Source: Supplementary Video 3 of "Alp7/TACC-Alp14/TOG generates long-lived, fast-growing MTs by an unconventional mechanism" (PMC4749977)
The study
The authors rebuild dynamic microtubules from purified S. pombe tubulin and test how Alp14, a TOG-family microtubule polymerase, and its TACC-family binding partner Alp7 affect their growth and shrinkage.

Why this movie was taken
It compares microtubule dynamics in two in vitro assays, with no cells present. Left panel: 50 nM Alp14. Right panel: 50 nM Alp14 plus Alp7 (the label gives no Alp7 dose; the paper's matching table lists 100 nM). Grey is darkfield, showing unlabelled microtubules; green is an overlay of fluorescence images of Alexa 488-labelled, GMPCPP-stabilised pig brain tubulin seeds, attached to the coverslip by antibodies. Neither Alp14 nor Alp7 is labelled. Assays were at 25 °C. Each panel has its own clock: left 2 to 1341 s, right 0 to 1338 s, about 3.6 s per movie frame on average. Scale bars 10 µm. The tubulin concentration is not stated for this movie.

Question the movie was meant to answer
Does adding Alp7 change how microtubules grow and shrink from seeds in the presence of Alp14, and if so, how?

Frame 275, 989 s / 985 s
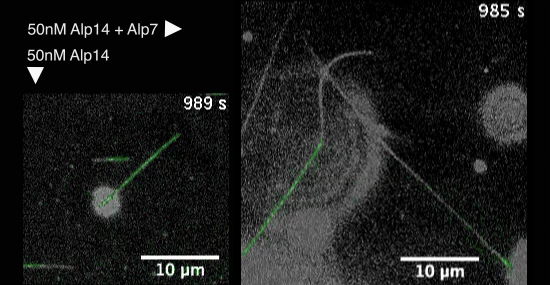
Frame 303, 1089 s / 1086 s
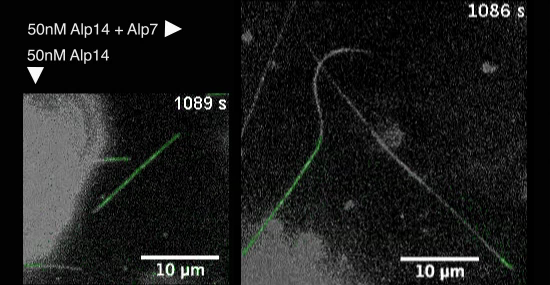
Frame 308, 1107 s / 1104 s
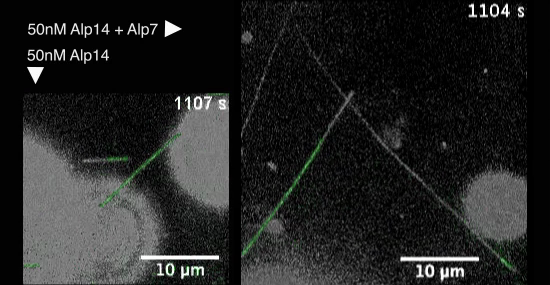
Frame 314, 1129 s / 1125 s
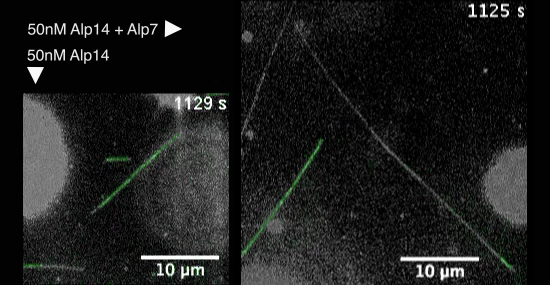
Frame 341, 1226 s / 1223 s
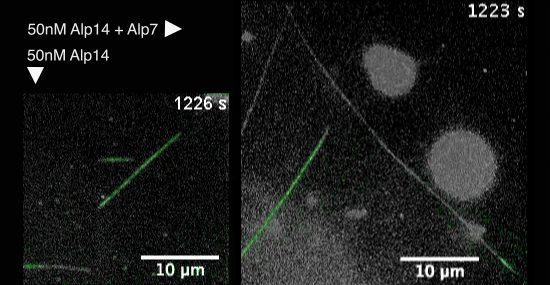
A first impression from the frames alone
Release, elastic recoil and catastrophe coincide, with some lattice already missing. Seen: the bent extension of about 17 µm springs straight between 1089 and 1093 s, but the first straight image measures about 14.5 µm; shrinkage then runs to the seed by about 1122 s. After minutes of strong bending the remaining lattice shows no lasting bend. Inference: depolymerisation may have eroded the anchor and freed the tip, which is the reverse of release triggering catastrophe. Tip breakage exposing GDP-lattice, or accumulated bending strain causing catastrophe, are alternatives. At roughly 40 µm/min, 2.5 µm takes about one frame interval, so the order cannot be resolved here.

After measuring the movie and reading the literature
Stuck, bent microtubule springs free as it shrinks
One microtubule that kept growing for about four minutes with its tip stuck and its shaft bent let go, sprang straight and shrank away within a single frame interval; the missing length is what ordinary shrinkage would remove, but which came first, release or shrinkage, cannot be told.

The order of events, the point of the finding, could not be settled. One microtubule was available (1 of 1 held tips), and the three other movies opened show no recognisable second case in sampled frames.

What is seen is clear. In the Alp14 plus Alp7 panel, a microtubule grows from a long fixed seed until its tip stays at one spot. For about four minutes the shaft goes on lengthening and bows into a hook, at 15-16 nm/s, close to the paper's mean of 15.2 nm/s. Between 1089 and 1093 s the hook is replaced by a nearly straight shaft, which shrinks back to the seed over about 25 s.

The first reader's measurements hold. The last two bent frames each measure 16.9 µm, with a tracing bias of about 0.1 µm on synthetic curves. The first straight frame measures 14.4 to 14.7 µm by three estimators. So 2.2 to 2.6 µm is missing, and drift, splicing and tracing do not explain it.

Ordinary shrinkage can account for the loss. After release the end shortens at 0.60 µm/s on average, with single intervals from 0.43 to 0.82. The same microtubule, in an earlier catastrophe with no held tip, shrank faster, at 0.74 µm/s. Line fits put the start of shrinkage 0.2 to 1.2 s before the last bent image; allowing the faster rates moves it to as late as 1.1 s after. That image shows no shortening. So shrinkage began within about a second of it, but release just before catastrophe remains possible. This agrees with the reader's statement that the order is unresolved.

I favour catastrophe first at about even odds: catastrophes occur here without any held tip, and losing the end lattice would free a stuck tip. Breakage is less favoured. The held site is empty afterwards and no rod is seen, but a piece could have drifted away, and pinning is known to promote breaking at tighter bends. Chance coincidence is unlikely, below about half a percent at the paper's catastrophe frequency, though that is reckoned after the fact.

What held the tip, and whether Alp14 or Alp7 matter, is untested. The paper does not mention the event in the text, supplement and Figures 4-7 examined. Microtubules growing against barriers are already known to buckle with the end fixed and to undergo catastrophe, nearest in PMC6035287. What remains new is one more example in another protein mixture.

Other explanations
1. Release first, catastrophe within about a second (shock, or loss of a protecting contact): about 0.27. For: first-interval rates of 0.70-0.82 µm/s, seen in the free control and once in this event, give onsets up to 1.1 s after frame 304. Against: a longer delay does not fit; line fits put onset before frame 304.
2. Tip breakage exposing GDP lattice: about 0.2. For: gives release and catastrophe together; with late onset a piece could be up to about 2 µm. Against: not needed to explain the length; site empty afterwards and no rod seen nearby, though a piece could have diffused or left focus. Curvature of 0.29 per µm is below the mean 1.4-1.7 per µm of reported breaks (taxol gliding assays and cells). But the same paper finds pinning raises breaking strongly, which favours this rival.
3. Bending or compression promoted the catastrophe: compatible with 1 and the best explanation; cannot tell from one event. Load about 1-2 pN (assumed rigidity). Growth was not slowed.
4. Artefact (splice, drift, tracing, tilt): under 0.03; tilt would need about 30° and should defocus the tip (inference).

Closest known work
Nearest opened: PMC6035287 (passages). Microtubules growing against a microfabricated barrier stall, slide or buckle with the end fixed, contacts can end in catastrophe, and a TOG-like protein, CLASP, keeps buckled ends growing. Same: fixed end, buckling during continued growth, catastrophe as an ending. Differs: real barrier, CLASP/EB3. Left as new: only a single case with fission yeast tubulin, Alp14 and Alp7, with recoil and catastrophe in one 3.6 s interval; no new mechanism.
PMC5079405 (review, passages): buckling force and barrier catastrophe.
PMC9719553 (passages): pinned, bent taxol microtubules break in gliding assays; differs in curvature and visible breakage.
PMC9701203 (passages): anchored Dis1 promotes catastrophe of attached tips in cells; oligomerised Alp14 did not have this effect.
PMC2173003 (Janson 2003): tried, not available; known only through PMC6035287, that compression advances catastrophe.

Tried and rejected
Resolving the order by back-extrapolation: first looked like catastrophe first; the free control's faster rate and a third length estimate removed that.
Growth stall before catastrophe: last 36 s at 4.8 +/- 5.9 nm/s against 17-18, but a plateau model barely improves the fit and similar low windows occur earlier; rejected.
Tracing failures: a forced waypoint inflated frames 300-304 to 18 µm; the route tracer misplaced the tip at the crossing microtubule (frame 306 10.2 µm in checks, against 12.05 and 12.31), so its values after 305 are not used. Frame 306 is about 11.6 µm by eye. The first early-catastrophe fit failed and the second was poor; a check replaces them.
Recoil time as a clock: 0.3-1.6 s depending on assumptions, too loose.

